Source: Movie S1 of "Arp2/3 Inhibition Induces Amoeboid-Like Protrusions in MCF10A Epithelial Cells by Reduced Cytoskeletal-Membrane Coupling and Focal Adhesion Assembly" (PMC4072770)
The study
The authors inhibit or deplete the Arp2/3 complex, which assembles branched actin, in cultured human breast epithelial cells (MCF10A), and examine cell migration, edge protrusion and adhesion.

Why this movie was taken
It belongs to the two-dimensional random migration assays, with cells plated sparsely on fibronectin-coated glass coverslips, and is also used when the paper describes cell edge protrusions. Five panels side by side, labelled left to right: wildtype (untreated); 50 µM CK-312 (control compound); 12.5 µM CK-869 (Arp2/3 inhibitor); 50 µM CK-869; Arp3 siRNA (knockdown of an Arp2/3 subunit). Greyscale transmitted light, apparently phase contrast, with no fluorescent marker. The methods say cells were plated four hours before imaging. The printed clock (hr:min) runs from 00:00 to 08:20 over 100 frames, about 5 min apart. Scale bar 20 µm.

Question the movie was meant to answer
How do cell movement and the shape and behaviour of the cell edge compare between untreated, control-compound, inhibitor-treated and Arp3-knockdown cells?

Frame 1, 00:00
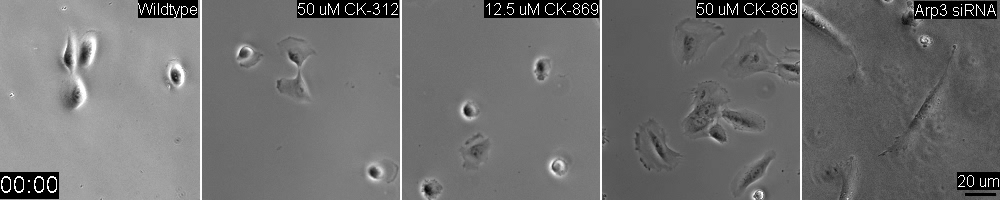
These are MCF10A breast epithelial cells, plated sparsely so that each crawls largely on its own across fibronectin. In cells like these, Arp2/3 normally nucleates new actin filaments as branches on existing ones, and the growing network pushes the membrane out as a broad, thin lamellipodium. Integrins grip the fibronectin beneath it, and myosin II pulls the body and rear along. The experiment asks what edge and what movement remain when branching is blocked acutely by CK-869 or depleted by Arp3 siRNA, with CK-312 as control compound.

At least four hours after plating, spreading is uneven. Untreated cells are still thick enough to give strong phase halos, three of them grouped closely, and the lower one thins toward its outer side, possibly into a lamella. In CK-312, two cells joined by a narrow bridge spread smooth fans away from each other, perhaps as recently divided sisters; others are rounded with thin skirts. At 12.5 µM CK-869 most cells are round, while one is flat and ragged. At 50 µM the cells are well spread, several with jagged margins, others spindle-shaped. Arp3-depleted cells are long and tapered, without obvious broad fans, as expected if branched actin is scarce. One frame cannot show motility, and the contrast reveals cell thickness, not actin itself.

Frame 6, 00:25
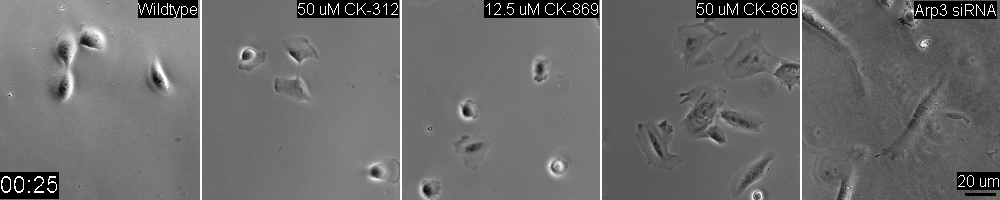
Untreated cells are already relocating, while cells with impaired Arp2/3 mostly reshape their edges in place. The lone wildtype cell travels roughly 10 µm toward the group, half a cell length or more, and lengthens across its direction of travel, consistent with a broad leading edge pulling the body along. In the trio, the upper outer cell swings away from its neighbour within about 15 minutes, and the lower cell shifts sideways while staying attached. The CK-312 pair keeps smooth fans as its bridge thins to a thread, so the two cells are probably pulling apart.

At 50 µM CK-869, cell bodies hardly move, but margins break into deeper notches and prongs. Probably scattered adhesions hold while the edge between them retracts, without a branched network to refill the gaps. At 12.5 µM, the flat cell remodels its ragged edge and the round cells stay put. The central Arp3-depleted cell withdraws its long upper tip, and a neighbour's tapered process lengthens. The lower neighbour instead pushes out a broad but serrated front, so knockdown does not abolish widening. A narrow body beside the central cell at 00:25 is not joined to it and is probably drifting material.

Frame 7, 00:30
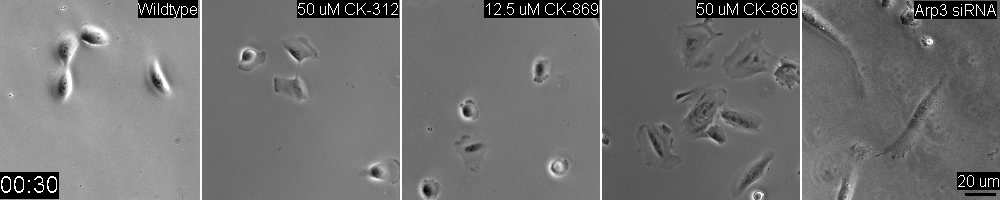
Over these five minutes the edges remodel more than the cell bodies move, which suits a process in which protrusion and adhesion turn over in minutes while net displacement builds slowly. The wildtype trio stays linked: the lower cell remains tethered to its neighbour, and its thin outer margin changes little, so its small shift says nothing yet about motility. The CK-312 pair keeps its smooth fans and is still joined by a fine thread.

At 50 µM CK-869, the large central cell shows the clearest change. Its notched upper margin has drawn back, leaving a slender prong standing out beside the body. This supports the earlier idea that adhesions pin a few points while contraction withdraws the membrane between them, although adhesions are not visible here.

The lower Arp3-depleted neighbour keeps a broad front, but its rim has split into separate teeth rather than one even arc, as expected if too little branched actin is left to fill the gaps between bundles. The central depleted cell keeps its long, tapered shape.

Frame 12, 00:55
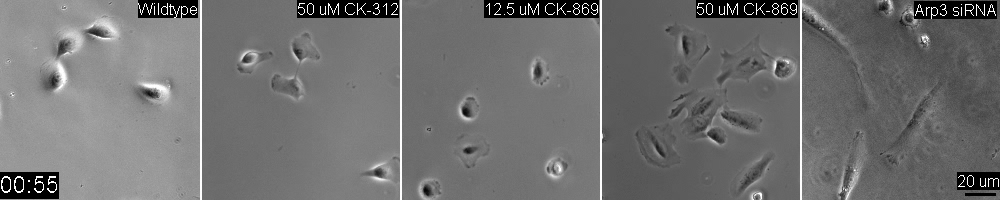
The untreated cell that was crawling alone has now turned, showing that it can dismantle one axis and build another within minutes. Its long body shortens by about 00:40, then re-extends nearly sideways by 00:50, probably as the old ends release and a new edge protrudes. In the trio, the lower cell broadens and the long neck to its neighbour shortens until the two bodies nearly abut at a narrow point, so that contact holds. The CK-312 pair also remains tethered.

At 50 µM CK-869, retraction outpaces refilling: the upper broad cell collapses to a narrow body with lobes, mostly between 00:45 and 00:50, which fits sudden adhesion release under contraction. Protrusion is not abolished, however, because the cell at lower left extends a wide, ragged-edged skirt. Another cell draws in and rounds up by 00:45, through detachment or mitotic entry; chromosomes cannot be seen.

The central Arp3-depleted cell stays put, reworking only its lower tip. Its lower neighbour loses the toothed front it had spread and narrows to a point by about 00:50, so that broad protrusion was short-lived.

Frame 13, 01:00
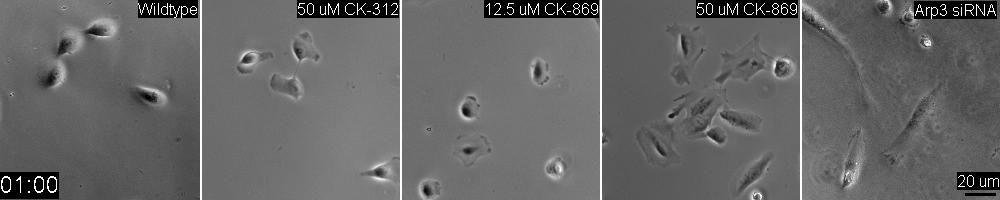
The untreated single cell is moving broadside, at right angles to its long axis, so its new orientation does not mean it is crawling tip-first. Its body has shifted by roughly 2 µm in five minutes, and its trailing flank has drawn clear of a small particle it was touching. The shape is nearly unchanged, which suggests that protrusion on one flank is balanced by release on the other, although the thin leading margin is hard to resolve. Its weaker halo is not evidence of flattening, because the whole panel darkened.

The trio keeps its contacts and the CK-312 cells hold their smooth fans. At both CK-869 doses, irregular margins change slightly while cell bodies stay put. The central Arp3-depleted cell is also stationary. Edge activity therefore persists with Arp2/3 impaired, but over these minutes it is not producing visible travel.

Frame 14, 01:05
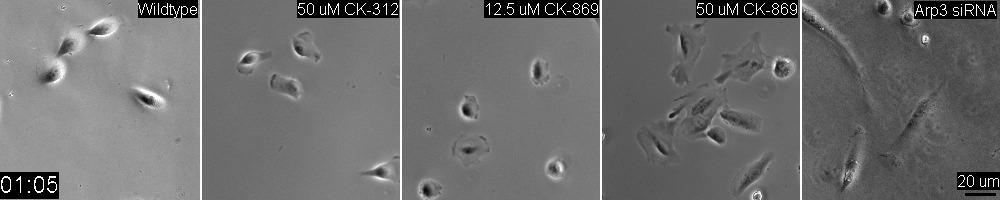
The two CK-312 cells finally separate: the thread joining them, still whole at 01:00, is gone by 01:05, leaving a short stub on the lower cell. They had been spreading fans in opposite directions, so the thread probably parted under their pull; if they are recent sisters, this would be the end of abscission, but no division was seen. The upper cell loses the point at which it was held, as tension would predict.

The lone untreated cell keeps crawling broadside for a second consecutive interval, which makes persistent travel more convincing than jitter. Its body moves roughly another 2–3 µm away from the stationary particle behind it, while its long axis tilts slightly and one end reaches a little farther. Probably the leading flank protrudes as adhesions release along the opposite flank, although the thin front remains unresolved. The lower cell of the trio looks rounder and broader but remains linked to its neighbour.

At 50 µM CK-869, irregular margins are modestly reworked around nearly stationary bodies, and the central Arp3-depleted cell stays long and in place.

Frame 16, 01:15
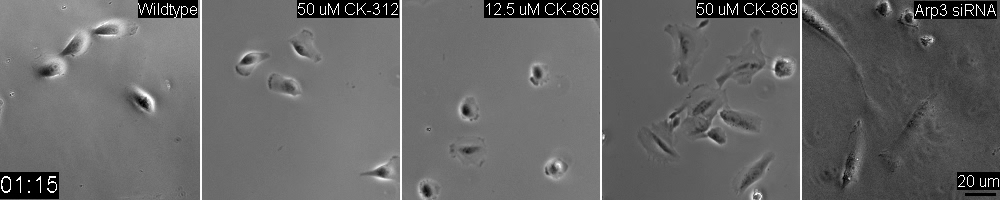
The lone untreated cell is still travelling broadside, but it is now also pulling in one end. Its body advances roughly 4 µm in ten minutes, and between 01:10 and 01:15 the end on its trailing side withdraws, so the cell shortens and its long axis steepens. Probably adhesions at that end released under myosin tension, another step in its steering. In the trio, the upper cell spreads a thin, ruffled margin away from its neighbours and the middle cell follows its direction, while the contacts hold.

At 50 µM CK-869, the lower-left cell loses the wide skirt it extended earlier. The skirt shrinks, with fine streaks at its edge by 01:10 that are probably retraction fibres, leaving a narrower body in place. At 12.5 µM, the flat cell's rounded rim likewise draws back to a frayed, concave margin. Inhibited cells can therefore still protrude, but these sheets are not sustained or turned into travel. CK-312 cells keep smooth fans. One Arp3-depleted cell lengthens slightly at its tapered tip, without broadening.

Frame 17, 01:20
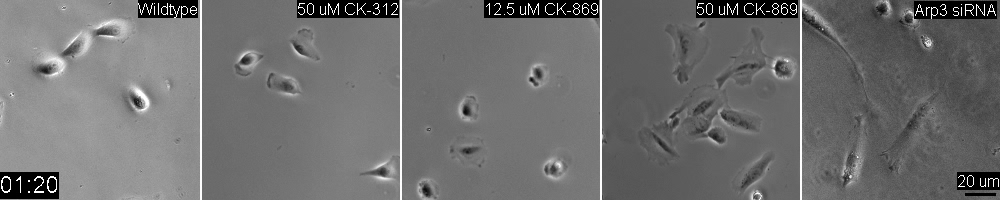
The untreated cells keep turning shape change into travel. The lone cell advances roughly 3 µm more in the same direction while becoming a shorter, rounder oval. Its trailing end, already withdrawing by 01:15, follows the body in, as expected if rear adhesions release and myosin contraction recovers the tail. In the trio, the lower cell's outer flank moves about 2 µm toward its neighbours past a stationary particle, so this is real movement within a group that stays connected. A thin, textured margin, probably of another cell outside the view, advances beside that particle. It could be a lamella, but too little is visible to be sure.

The CK-312 cells reshape their smooth fans modestly. At both CK-869 doses, small edge changes again bring little body displacement. The right-hand Arp3-depleted cell looks sharper but stays long and in place; with contrast changing across its panel, this is not evidence of new spreading.

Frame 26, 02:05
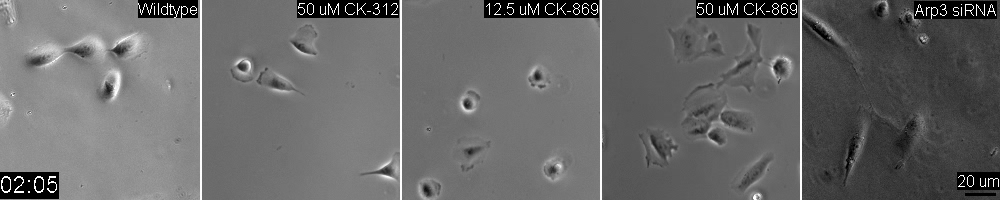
The untreated cells carry on travelling: the lone cell covers nearly 20 µm in 45 minutes and comes close to the upper trio cell, which has itself moved more than 10 µm while staying linked to the trio. Under CK-312, the middle cell polarises, keeping a broad front at one end while the other draws out into a tapered tail.

At 50 µM CK-869, the narrow upper cell spreads again into a wide, lobed sheet, and the lower-left cell extends prongs and then partly withdraws them. Their bodies stay nearly in place, so protrusion resumes without effective travel.

The Arp3-depleted cells meet through thin processes. One cell's tip touches a neighbour's by about 01:35; the neighbour's process then thins, probably under tension, and from 01:50 a slender concave-edged strip links the junction toward the right-hand cell. Which cell made it is unclear. The lower cell's body slides several µm toward this junction, leaving a tapered tail, so knockdown cells can move, if slowly.

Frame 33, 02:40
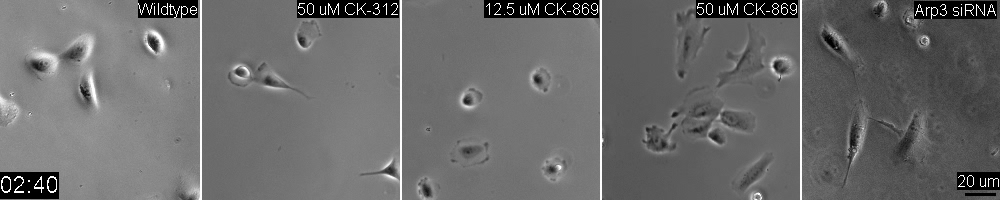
Untreated cells can break contact and still travel efficiently. The cell at one end of the linked row separates by about 02:10, becomes compact, then moves roughly 15 µm away. Probably cell–cell adhesion gave way as protrusion continued. The former lone cell, now just below the row, covers a similar distance sideways, narrowing to a tapered end. The polarised CK-312 cell shifts only slightly, toward its rounded neighbour, while its tail lengthens.

At 50 µM CK-869, the upper lobed sheet collapses again into a narrow, ragged body between 02:20 and 02:30. Repeated spreading and collapse suggests that the sheet is poorly stabilised. The lower-left cell contracts but keeps a beaded strand to the central group. At 12.5 µM, the flat cell spreads more evenly in place.

The right-hand Arp3-depleted cell does what its tapered neighbours do not: from about 02:15 it spreads a broad, thin sheet with a dark, toothed rim from its lower end, so knockdown leaves some capacity for lamella-like protrusion, perhaps through residual Arp2/3. The lower cell pushes its tip past the strand and then partly withdraws it; the strand remains taut to the right-hand cell, its owner still unclear. The upper cell shortens toward its thread, consistent with rear release.

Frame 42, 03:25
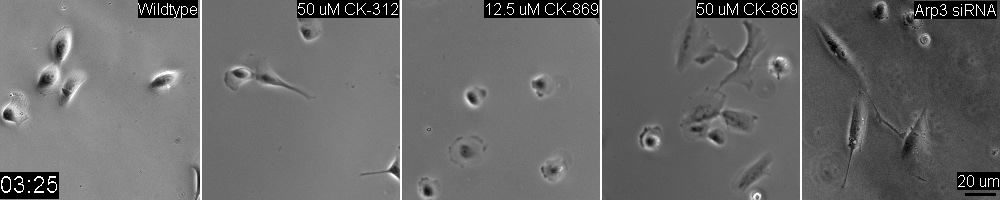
Untreated cells keep turning repolarisation into travel. The cell that left the row, now the lone one, rounds up around 02:50–03:00 without stopping, then elongates across its path, ending roughly 25 µm away; probably it loosens old adhesions while rebuilding its front. The earlier lone cell packs in beside the two still-linked cells, and the textured margin seen earlier proves to be a lamella, as its cell body follows it into view.

In CK-312, the rounded cell spreads a broad fan away from its polarised neighbour while the two touch; the neighbour stays in place. At 12.5 µM CK-869, the flat cell spreads more evenly into a frayed disc without much travel. At 50 µM, the lower-left cell loses its strand and rounds up by 03:10, then regrows a lobed skirt. The branched cell's side arm lengthens and by about 03:20 meets a lobe put out by the upper cell.

The right-hand Arp3-depleted cell keeps its broad, thin sheet until about 03:10, then narrows. The lower cell advances its tip until about 03:10 and withdraws it by 03:20, gaining only about 4 µm. The strand stays taut after that withdrawal and runs on into the upper cell's lengthened process.

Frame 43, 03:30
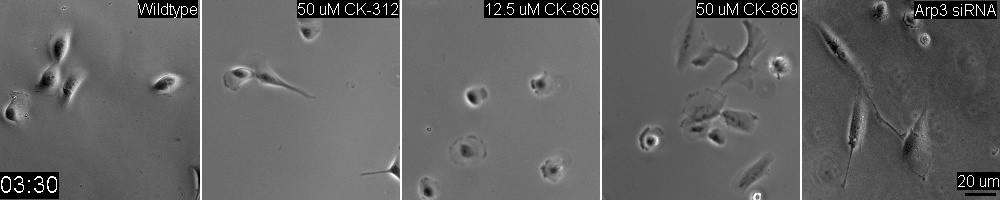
The untreated cells rework their leading edges within five minutes. In the newly arrived lamellar cell, the upper margin now spreads past a bright particle that sat on its edge, and the particle lies slightly closer to the body. Probably new branched actin is extending the margin while retrograde flow carries the particle inward, if it is attached to the cell. The ruffled lower corner smooths and the body follows by only about 1 µm. The nearest clustered cell shifts its protrusion toward this neighbour, with a streaked margin replacing an earlier ruffle and the gap between them narrowing. The lone cell shortens as it shifts a few µm.

At 50 µM CK-869, one cell of the central group spreads a somewhat wider frayed sheet, and the lower-left cell keeps its lobed skirt, neither travelling. The CK-312 cells hold position. The right-hand Arp3-depleted cell again shows a thin, curved margin round its lower end, reaching a dark tip, so its lamella-like spreading has resumed on a small scale; the strand between it and the upper cell stays taut.

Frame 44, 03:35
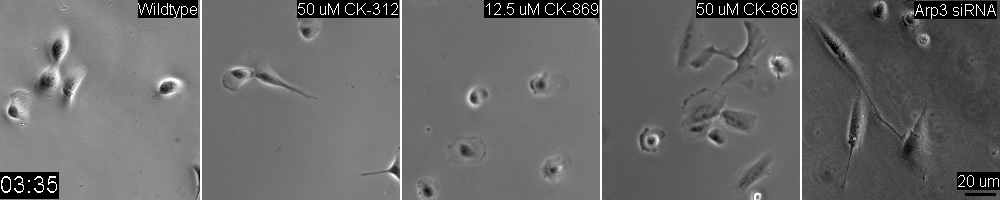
The untreated cells are turning leading-edge assembly into directed advance. The lamellar cell's fan reorients toward the cluster: its upper outer corner extends roughly 2–3 µm, the lower margin draws in, and the body follows by about 2 µm. The bright particle moves roughly 2 µm back toward the body while specks on the glass stay fixed. If attached to the cell, it strengthens the case for retrograde flow, because a cell simply advancing over a stationary particle would not displace it. Probably actin assembles at the margin while the older network moves inward.

The nearest clustered cell fills out its streaked protrusion into a broad, ruffled arc, nearly closing the gap; contact is not certain. The lone cell becomes rounder as it shifts about 2–3 µm.

At both CK-869 doses, uneven margins are reworked with little body movement. The Arp3-depleted cells stay put; the right-hand cell's curved lower margin fades to its dark tip, so that spreading is weak or brief rather than a new front.

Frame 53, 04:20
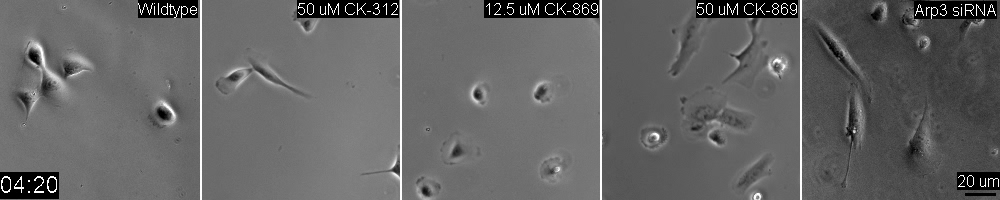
The untreated cells show what probably is contact-driven repolarisation. The lamellar cell's fan meets the middle clustered cell by about 04:00, and a concave edge then spans the junction while its rear draws out into a tail. The middle cell loses its ruffle on that side and spreads a broad lamella away from the contact, as in contact inhibition of locomotion, though the junction holds. Its right-hand neighbour swings its axis by nearly 90° and moves away behind a broad fan. The bright particle travels about 10 µm with the lamellar cell, so it is attached. The lone cell elongates until 04:05, then rounds, having covered roughly 17 µm.

At 50 µM CK-869, the branched cell's side arm parts from its neighbour by 04:00 and shortens, probably under tension. The Arp3-depleted strand lets go of the right-hand cell between 03:45 and 03:50 and recoils nearly 20 µm toward the upper cell, so it was under tension and now reads as the upper cell's own process. The right-hand cell then carries a thin, broad sheet at its lower end. Bodies barely travel in either condition, and the joined CK-312 cells also stay nearly in place.

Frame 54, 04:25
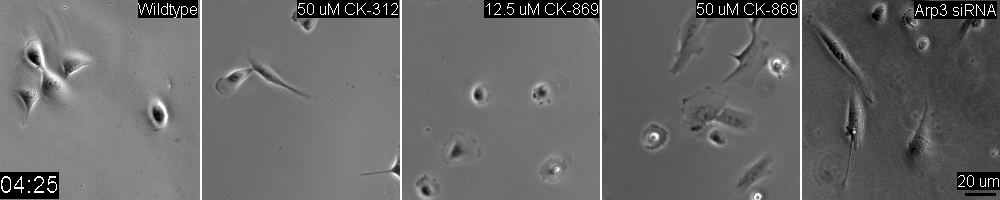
The lone untreated cell is still turning leading-edge activity into travel. At 04:20 it has a textured, ruffled margin along one flank. By 04:25 its body has moved roughly 4 µm toward that side while specks on the glass stay fixed, and its long axis has swung more nearly across its path. Most of the ruffle is gone, with a small remnant at one tip. Probably the branched-actin front attached and flattened, or folded back, as myosin brought the body forward; the thin edge is too faint to choose between these. The cell has also become a slimmer oval, so the rounding seen at 04:20 was brief.

In the cluster, the right-hand cell pulls in the outer end of its lower side by several µm and becomes more triangular, so its fan is being reshaped rather than simply advanced; the other contacts hold.

CK-312 cells barely change. At both CK-869 doses, rims are slightly reworked around stationary bodies, and the Arp3-depleted cells stay in place.

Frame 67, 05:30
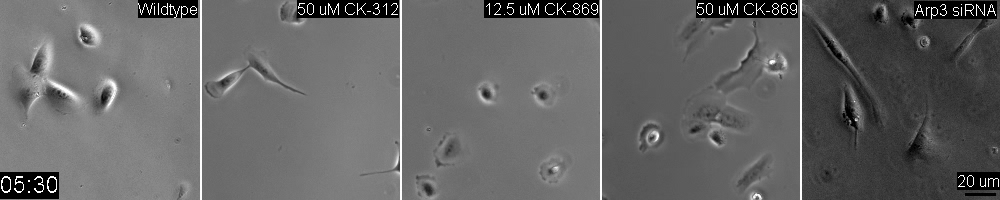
Arp3-depleted cells can still protrude in narrow processes as well as sheets. The upper cell's lower tip lengthens by roughly 15–18 µm while its body stays put: a thin prong shoots ahead, mostly in the first 20 minutes, a small sheet flares briefly at its base by 04:45, and the thicker process fills in toward its tip by 05:30. In fibroblasts, losing Arp3 raises FMNL2/3 formins and filopodia (PMC7882613), so formin-built bundles are one possible source; nothing here identifies it. The lower cell withdraws most of its long tail, largely after 05:00, as its body moves 5–7 µm the opposite way, consistent with rear release. Another depleted cell creeps into view as a tapered spindle.

Untreated cells travel much farther. The lone cell covers about 35 µm toward the cluster, and the right-hand cluster cell breaks away, narrows to a tail, then retracts it between 05:10 and 05:20 and becomes compact. The middle cell elongates toward the arriving lone cell.

At 50 µM CK-869, the branched cell spreads into a concave-edged ribbon toward the central group, without comparable travel. At 12.5 µM, two cells shift about 5 µm. The joined CK-312 cells barely move, but a third shifts roughly 10 µm behind a ruffled margin.

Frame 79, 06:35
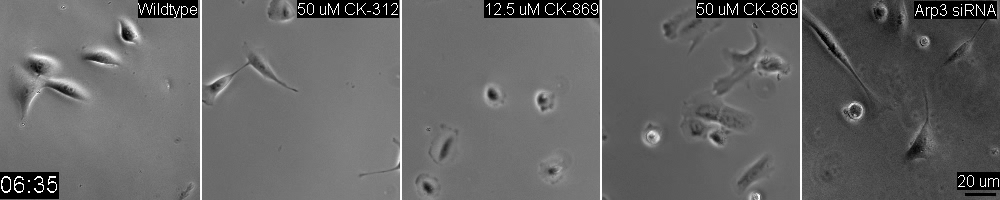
One Arp3-depleted cell loses its spread shape. The lower cell shortens its tail by 05:45, draws in both ends, and is round and strongly refractile by 06:15, with a dark bleb or debris beside it; it then stays put. Mitotic rounding and loss of adhesion are both possible, since no chromosomes or division are visible. Its upper neighbour's tip, narrow before, flares into a small ragged fan from 05:45 to about 06:15, then thins to a faint taper. Broadening is therefore possible after knockdown, perhaps through residual Arp2/3, but it is brief. The spindle cell that crept into view moves roughly 10 µm, drawing out a thin rear thread.

The untreated cell approaching the cluster turns near the middle cell's tip. It elongates, rounds by 06:05, then moves on, lengthening across its path, about 25 µm away by 06:35. Contact repulsion is a guess because touching is unclear. The upper separate cell travels similarly far.

At 50 µM CK-869, the lower-left cell loses its skirt and rounds up again, while the ribbon-like cell broadens its lower end, then thickens and shortens, without comparable travel. In CK-312, the joined cells shift slightly apart, stretching their bridge.

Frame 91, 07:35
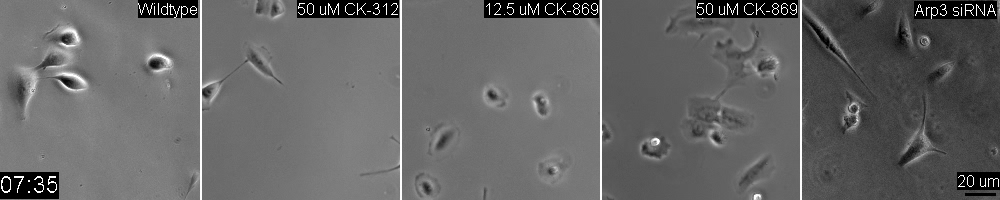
The rounded Arp3-depleted cell probably divided, so rounding for mitosis now looks likelier than simple loss of adhesion. It resolves into two adjoining refractile bodies by 07:05, and by 07:35 the pair begins to respread with uneven margins. Chromosomes are invisible, so fragmentation remains possible. The depleted cell below stays in place but grows a short, concave-sided side prong after 07:15. The spindle cell pulls in its rear thread by 06:50 and creeps on, so tapered knockdown cells can travel.

Untreated cells pull away from contacts while staying mobile. The lone cell becomes compact by 06:55 and curves back toward the cluster, covering about 25 µm behind a ruffled margin. The clustered cell nearest it, now between the lone cell and a lower neighbour, fans outward by 07:05, then advances and draws its junction into a tail; the lower neighbour shortens onto a thin thread. The other separate cell travels similarly far.

At 50 µM CK-869, the lower-left cell spreads, collapses by 07:15 and spreads again without travelling, so protrusion restarts readily but is poorly stabilised. The ribbon-like cell's lower end thins to a strand, probably under tension. In CK-312, the polarised cell shortens its tail after 07:05 yet keeps its bridge.

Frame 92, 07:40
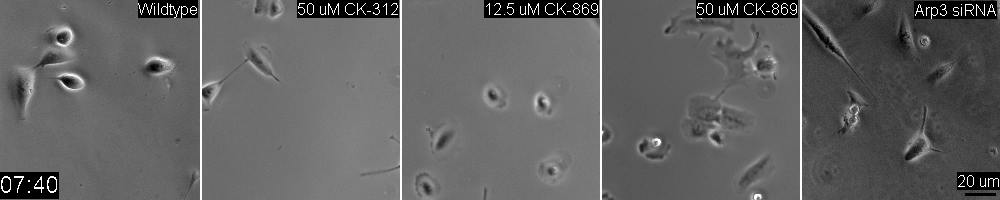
The Arp3-depleted cells still contract forcefully. The cell with the concave side prong pulls its long upper process in by roughly 6–7 µm and its lower end by about as much, so the body becomes shorter and thicker while the thin prong persists. A change this fast probably reflects adhesion release under myosin tension, and it produces little net travel. The two daughter-like bodies nearby keep respreading with ragged margins, which adds modest support for division.

The untreated cells reshape while moving. The separate cell lengthens across its path, and its lower flank advances about 2–3 µm while particles on the glass stay fixed, consistent with renewed broadside crawling. The upper cell's ruffle shortens as it becomes rounder and shifts a little. The cluster's lower cell pulls in its outer tip by about 2 µm, and its thread to the lamellar cell is now very fine but still unbroken, so the contact is under tension rather than released.

At 50 µM CK-869, the lower-left cell's skirt keeps its overall spread but opens a notch, another sign that protrusion and withdrawal run side by side in one margin, without travel. In CK-312, the joined cells keep their bridge.

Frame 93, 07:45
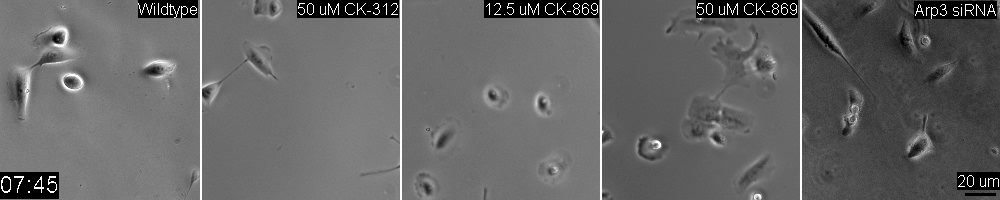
Untreated cells are finishing one retraction while keeping other contacts. The cluster's lower cell loses its thread between 07:40 and 07:45, draws in its pointed end and rounds into a compact oval, clear of its neighbours, either because cortical tension is no longer resisted or because it is rounding for mitosis; this interval cannot separate them. The middle cell still holds its taut tail to the lamellar cell, which narrows along its length. The upper cell shifts a few µm and widens its ruffled margin again. The separate cell's lower flank advances roughly another 2 µm past fixed specks, while one end becomes textured, so broadside crawling continues.

At 50 µM CK-869, the lower-left cell refills its notched skirt into a fuller, rounder sheet without travelling. Its protrusion can therefore restart within five minutes, as before.

The Arp3-depleted cell shortens its upper process further and its side prong is no longer visible, so that outgrowth did not become a front. The daughter-like pair lengthens slightly with smoother margins, consistent with respreading. The CK-312 bridge persists.

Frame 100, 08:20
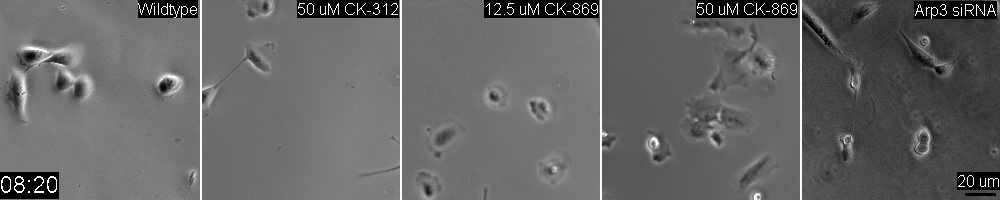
Dividing cells now show how Arp2/3 loss may change respreading. The untreated compact cell becomes fully spherical by 07:50–07:55, furrows by 08:05 and forms two daughters by 08:10. By 08:15 both spread broad, smooth fans away from each other while still joined, probably rebuilding branched-actin lamellipodia as mitotic cortical tension relaxes. Its rounding at 07:45 was therefore probably mitotic. The upper cell slides alongside the middle one, and the separate cell shifts roughly 10 µm.

The Arp3-depleted pair instead stretches into a thin, tapered chain; its link gives way between 08:15 and 08:20 and the bodies spring apart, strengthening the case for division. The formerly pronged cell rounds and is two-lobed by 08:20, so its earlier retraction was probably also mitotic. Arp3 depletion evidently permits division; in another cultured line, Arp3 knockdown likewise caused no build-up of tetraploid cells (PMC2527559). Two other depleted cells meet tip to tip by about 08:15, and one bunches up at the contact.

At 50 µM CK-869, the ribbon-like cell loses its strand. The lower-left cell's skirt collapses almost completely by 08:00, then spreads again on its other side by 08:10, another turn of the same cycle. At 12.5 µM, one cell becomes lobed. The CK-312 bridge persists.

